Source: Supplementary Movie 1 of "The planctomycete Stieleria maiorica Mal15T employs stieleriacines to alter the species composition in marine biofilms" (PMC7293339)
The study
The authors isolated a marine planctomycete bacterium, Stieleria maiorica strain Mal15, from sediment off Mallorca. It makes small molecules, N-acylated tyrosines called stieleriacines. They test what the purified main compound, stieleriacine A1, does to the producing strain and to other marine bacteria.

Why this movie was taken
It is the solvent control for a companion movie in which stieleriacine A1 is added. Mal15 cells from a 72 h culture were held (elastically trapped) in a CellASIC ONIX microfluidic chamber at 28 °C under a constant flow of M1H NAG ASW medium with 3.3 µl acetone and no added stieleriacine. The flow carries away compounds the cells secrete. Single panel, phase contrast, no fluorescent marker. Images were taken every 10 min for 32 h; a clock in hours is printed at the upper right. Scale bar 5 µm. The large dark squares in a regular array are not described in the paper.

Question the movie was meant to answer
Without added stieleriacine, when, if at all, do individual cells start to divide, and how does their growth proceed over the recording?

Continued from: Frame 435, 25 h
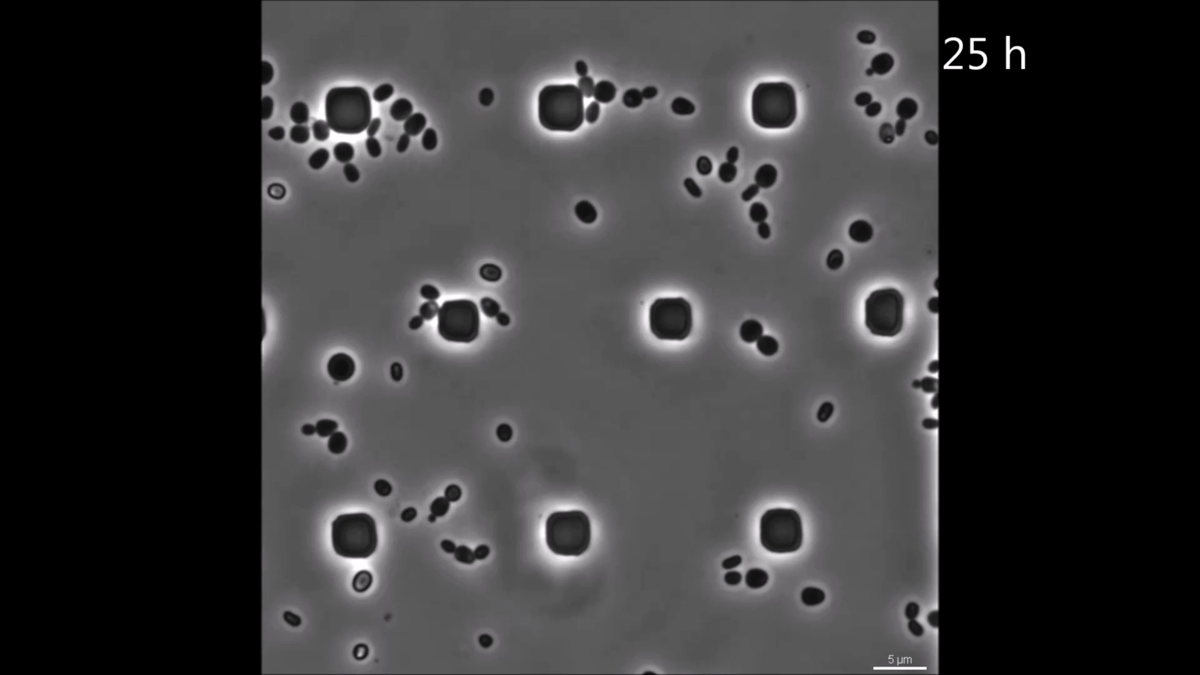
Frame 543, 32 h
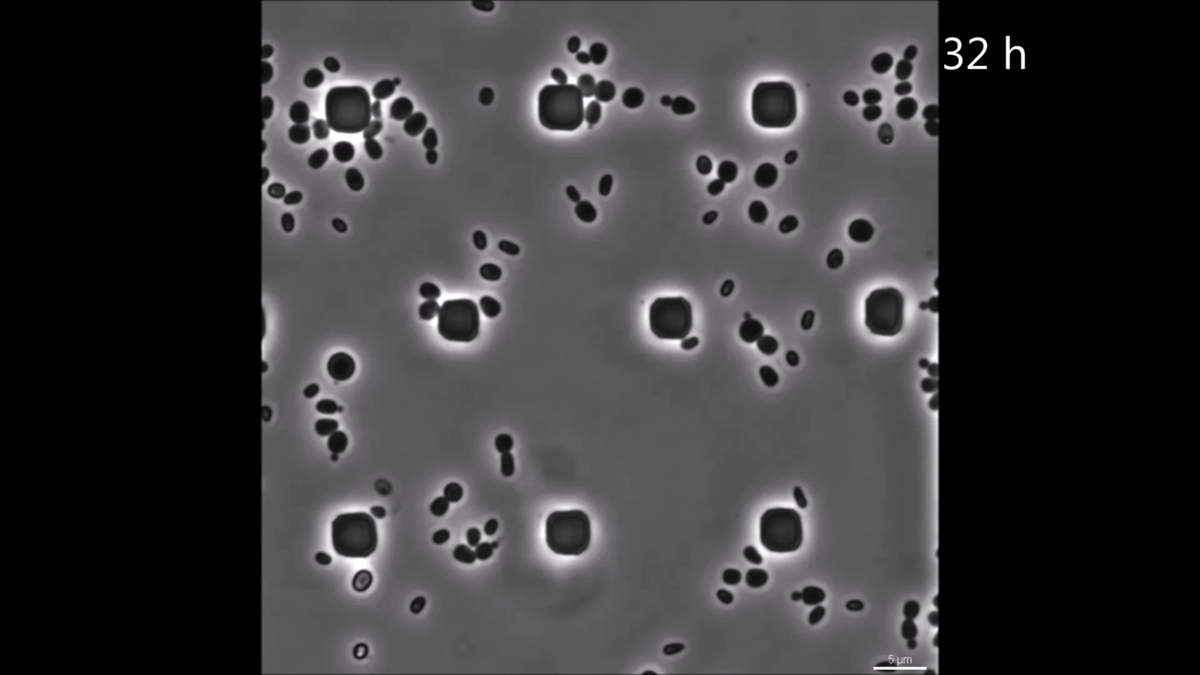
Growth is sustained to the end without added stieleriacine: the same mothers keep budding while settled offspring join them. More than 100 cells and attached buds are now visible, against about 80 at 25 h, even though many daughters still slip away.

Below the third pillar, two neighbouring mothers shed the daughters they carried at 25 h, stay unbudded for about 2.5 h, and then each raises and releases another. The larger cell of the pair beyond the middle-row pillar does the same and has a new bud at the same pole by the last frames. Adult cycles here thus still last about 4 h, with some 2.5 h spent unbudded, probably restoring mass. A pace that neither slows nor quickens as cells accumulate suggests that the flow keeps nutrients and secreted compounds roughly constant. Offspring settled beside the left middle-row pillar and the second pillar bud repeatedly too, with a similar rhythm.

Not all cells thrive. The once-pale cell above the lower-left pillar, which had turned dense, now fades in place, probably losing its contents. The oversized, unbudded mother stays about 2.5 µm wide while a dense core separates from a paler rim, perhaps cytoplasm shrinking from the envelope or an altered internal organisation. Two other pale cells darken while shrinking slightly, and neither clearly buds; two more remain inert.

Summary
Mal15 cells held in flowing medium resume growth within the first two hours, divide only several hours later, and then multiply by budding at a steady pace. Times here are hours elapsed; the printed clock rounds up. Most dense cells gain about 8 to 16% in area by 2 h, and the faster ones 30 to 45% by 4 h, while most pale cells keep their size. The first buds appear at about 6.4 h, and twelve of the original cells have budded by 11 h. A bud usually grows for about 1.4 to 1.7 h before release, the mother then stays unbudded for about 2.5 h, and the resulting cycle of about 4 h hardly changes to the end.

Mothers stay trapped while many slim daughters leave. Others settle, swell for about 4 to 6 h and then bud themselves, so the visible cells and attached buds reach about 48 at 19 h, 80 at 25 h and over 100 at the end. Cells arriving from elsewhere also add to this count.

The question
The movie answers clearly for the population and for about a dozen individual mothers. Without added stieleriacine, growth is visible by 2 h. Among the twelve cells that bud by 11 h, the first bud appears between 6.4 and 10.2 h, with a median near 7.6 h; one cell follows at 13 h and another only at 23 h. The movie's legend gives 6.25 h as the average start of division, close to the earliest buds seen here; the authors may have scored earlier signs or other cells. Growth continues to the end, with offspring also budding.

Lost daughters and arriving cells prevent an exact population growth rate, although the cycles of trapped mothers can be timed. This movie alone cannot show what stieleriacine does, nor whether acetone or removal of secreted compounds lengthens lag; those need the companion movie and further controls.

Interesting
1. Mothers rebud at the same pole each time: thirteen followed mothers made two to six successive buds there. The pole probably retains division machinery. I am confident of the site, not the mechanism. Tracking lineages with a tagged polar or envelope protein would test it.

2. A settled daughter waits about 4 to 6 h before her first bud, against about 2.5 h between buds in a mother. In *Planctopirus limnophila*, swimming daughters must become sessile before dividing (PMC4990742), so part of this wait could be a lifestyle switch, but gaining mass would also explain it. A flagellar reporter would help separate the two.

3. Some inactive cells wake very late. The lower dense cell of the trio shows no net growth for most of a day, then swells and buds at about 23 h, and a small cell in the lower field swells late without a clear bud. Another dense cell near the first row swells slightly early on and then stops. This could be a spread in dormancy depth. Several pale cells darken late, but they keep their size or shrink and none clearly buds, and one then fades, so darkening alone is poor evidence of recovery. Viability dyes and a ribosomal reporter would help.

4. One mother releases a daughter at about 9.3 h, loses her second bud near 12 h, swells to about 2.5 µm by about 19 h and then stops, later showing a dense core inside a paler rim. Blocked budding with biosynthesis continuing for some hours is possible, with low confidence from one cell. DNA and membrane staining could reveal extra chromosomes, altered compartments or damage.

